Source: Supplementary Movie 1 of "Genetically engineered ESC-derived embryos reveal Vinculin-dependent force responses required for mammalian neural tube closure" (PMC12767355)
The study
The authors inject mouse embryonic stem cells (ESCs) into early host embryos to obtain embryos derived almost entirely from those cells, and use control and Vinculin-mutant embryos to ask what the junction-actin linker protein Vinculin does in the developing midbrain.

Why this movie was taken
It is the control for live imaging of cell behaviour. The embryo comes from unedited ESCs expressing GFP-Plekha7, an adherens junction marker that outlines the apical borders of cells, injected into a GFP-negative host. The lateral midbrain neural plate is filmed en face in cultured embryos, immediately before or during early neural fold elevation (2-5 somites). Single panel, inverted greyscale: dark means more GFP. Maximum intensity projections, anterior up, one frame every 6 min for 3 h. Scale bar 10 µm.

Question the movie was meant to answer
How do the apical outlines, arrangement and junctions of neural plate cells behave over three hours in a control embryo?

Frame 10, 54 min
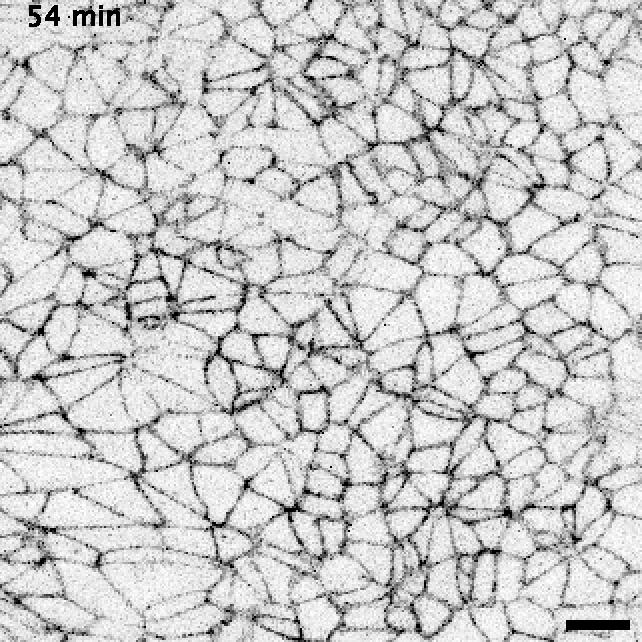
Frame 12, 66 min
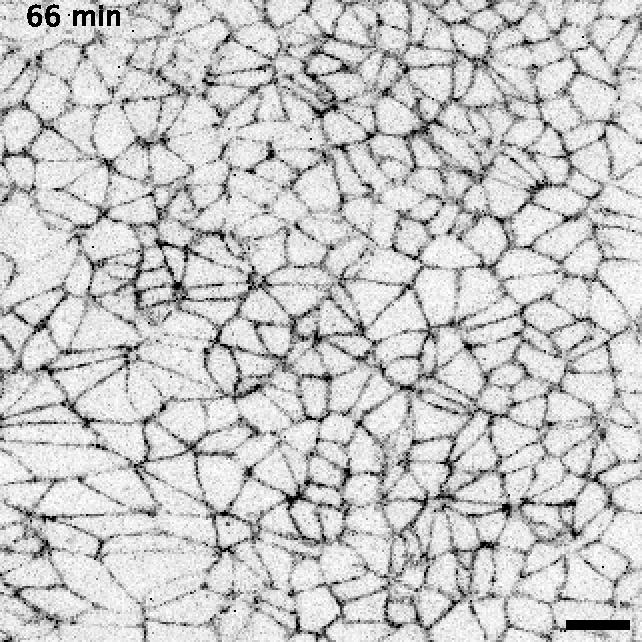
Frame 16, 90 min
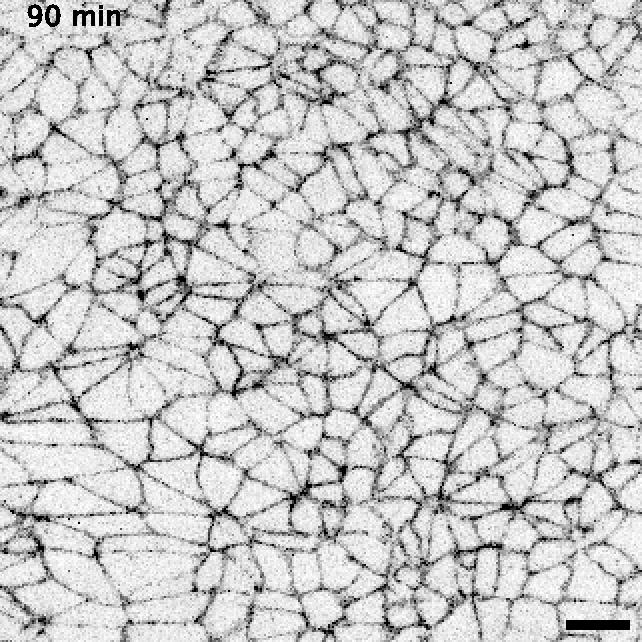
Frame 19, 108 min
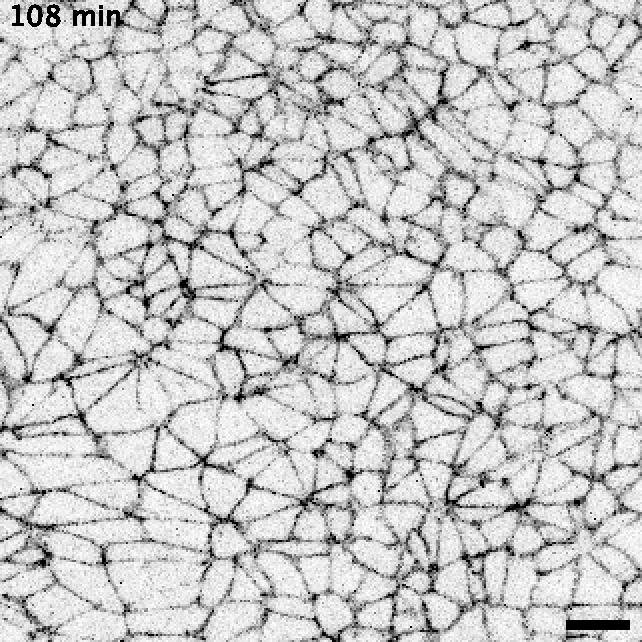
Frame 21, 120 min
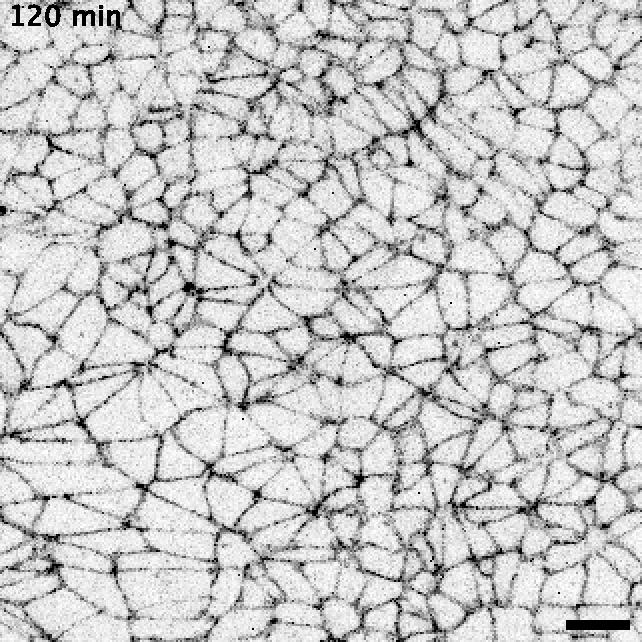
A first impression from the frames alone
A ladder of small apices collapses into one vertex, and slender apices later open from that vertex. Seen: a stack of compact apices with parallel cross-junctions is clear at about 48-78 min, then loses its rungs. By about 90-108 min a dense Plekha7 vertex and a few triangular cells occupy the place. From about 144 min, narrow slivers outlined by thin borders appear at the vertex and widen by 174-180 min. The notes treat the ladder settling, the vertex condensing and the later border changes as separate events. Inference: they may be one cycle in which several apices nearly close and some reopen. Pseudostratified cells can have very small apices, so near-complete apical closure without junction loss is possible. Alternatives are ingression of some cells, neighbour exchange, or new cells entering the surface. Cell identity across the collapse is not established.

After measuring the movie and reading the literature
A cell stack rearranges; no cells collapse
A ladder-like stack of five small cell tops in the mouse neural plate looked as if it closed into one point and reopened, but all five cells can be followed with their surfaces open and their shared borders intact; they only change shape beside a junction that was already there.

The candidate is a small stack of apices in the lower middle of a control neural plate, said to collapse into one vertex and partly reopen as slivers. Limits first: depth, nuclei and myosin cannot be tested from a projection, so nothing here bears on cause; and this is one ladder in one movie.

The stack is real. At 48-78 min three compact cells lie above a pair, with parallel borders and a dark vertex on their left. By 90-108 min two have become triangular and the ladder look is gone.

The cells are not. Five of five can be followed through 27 of 27 frames. Because watershed tracking draws a line even where there is no border, I compared the five shared borders with lines forced through the same cells' interiors. In 135 of 135 border-frames the real border was darker than every one of 135 false ones, and a digitally erased rung fell to the false level. No cell falls below 13.8 µm². L3 shrinks from 32 to about 15-20 µm²; L2 ends larger. Backward tracking agrees, and a synthetic pinch is followed down to 0.2 µm².

Nor is the vertex the product of a collapse. Two close vertices at 6-24 min have merged by 42 min, before the ladder changes, and darkness peaks at 66 min. The slender cell W, said to open late, is already at the surface at 24 min. It narrows from 4.1 to 2.6 µm between 120 and 156 min and then regains only about 0.5 µm.

Some measurements went against my first reading of a completed neighbour exchange. The Left-L3 contact shrinks but fluctuates, and where W approaches L4 at 168-180 min there is a pale gap, not a dark new border. So a rosette forming is well supported; its resolution is not. The opening may simply be a small central gap.

The source paper already reports these behaviours: 29 of 31 control rosettes formed by rearrangement, 5 of 47 had central gaps, mean apical area fell 22% over three hours, and Figure 7B shows a control rosette lasting 120 min. This cell group is not singled out.

In the two mutant movies no such cycle was recognised in one crop each, by eye, which is weak evidence. Another stack, at mid-left, might be what the reader meant; two of its cells persist, one widening from about 8 to 27 µm², with origin unknown.

Verdict: ladder and vertex real; collapse and reopening refuted at this site; ordinary rosette behaviour already in the paper.

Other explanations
1. Several apices nearly close and some reopen (first reader): about 1-2%. Against: 0 of 5 cells close, 0 of 135 border-frames lose the rung, W pre-exists; both synthetic controls (pinch; erased rung) would have been seen. 
2. Ingression of ladder cells: about 1%. Against: 5 of 5 present at frame 31. Basal events cannot be seen in a projection. 
3. Division or new cells entering make the slivers: about 3%. Against: W is tracked to frame 5; no furrow seen by eye in these cells. Not tested with nuclei. 
4. The late tip opening is a central rosette gap rather than neighbour exchange: about as likely as exchange. For: pale centre, no dark W-L4 border. The paper reports such gaps in 5 of 47 control rosettes. 
5. Artefact: drift is mostly below 6 px per frame. Fuzzy double borders by the L3-L5-R corner at frames 17-24 are probably depth projection, but do not create the ladder. 
6. The reader meant the mid-left stack (x 165, y 300): about 10%. Two of its cells were followed over frames 12-25 and persist (16 to 17 and 8 to 27 µm²). Other borders there were over-split, and the border-darkness test was not run there.

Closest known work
Nearest: PMC12767355 (opened, source): same movies, rosettes formed by rearrangement, small central gaps, apical constriction. What is left as new is only the description of this one cell group. 
PMC11500814 (opened in passages): theory of stalled higher-order vertices; it cites 15-40 min rosettes in Drosophila, while this vertex lasts about 2 h, as does the source's Figure 7B rosette. 
PMC10570144 (opened in passages): single-apex constriction and dilation linked to mitosis in neuroepithelia; would matter only if apices here had closed and reopened. 
PMC7655103 (opened with keywords, only reference-list text returned; otherwise abstract): lateral midbrain apical constriction. 
PMC6115189 (abstract only): Xenopus neural plate intercalation and junction contraction.

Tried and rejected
A check segmentation over-split L4, R and Top; replaced by checks. W area in a check leaked upward and 'Left' area in a check was split; neither series is used. W-L4 contact from a check was at first read as a new junction; the close-up shows a pale gap, so that is withdrawn. A check was empty. A whole-field search for closing apices, depth, nuclei and myosin tests could not be done properly from projected frames.

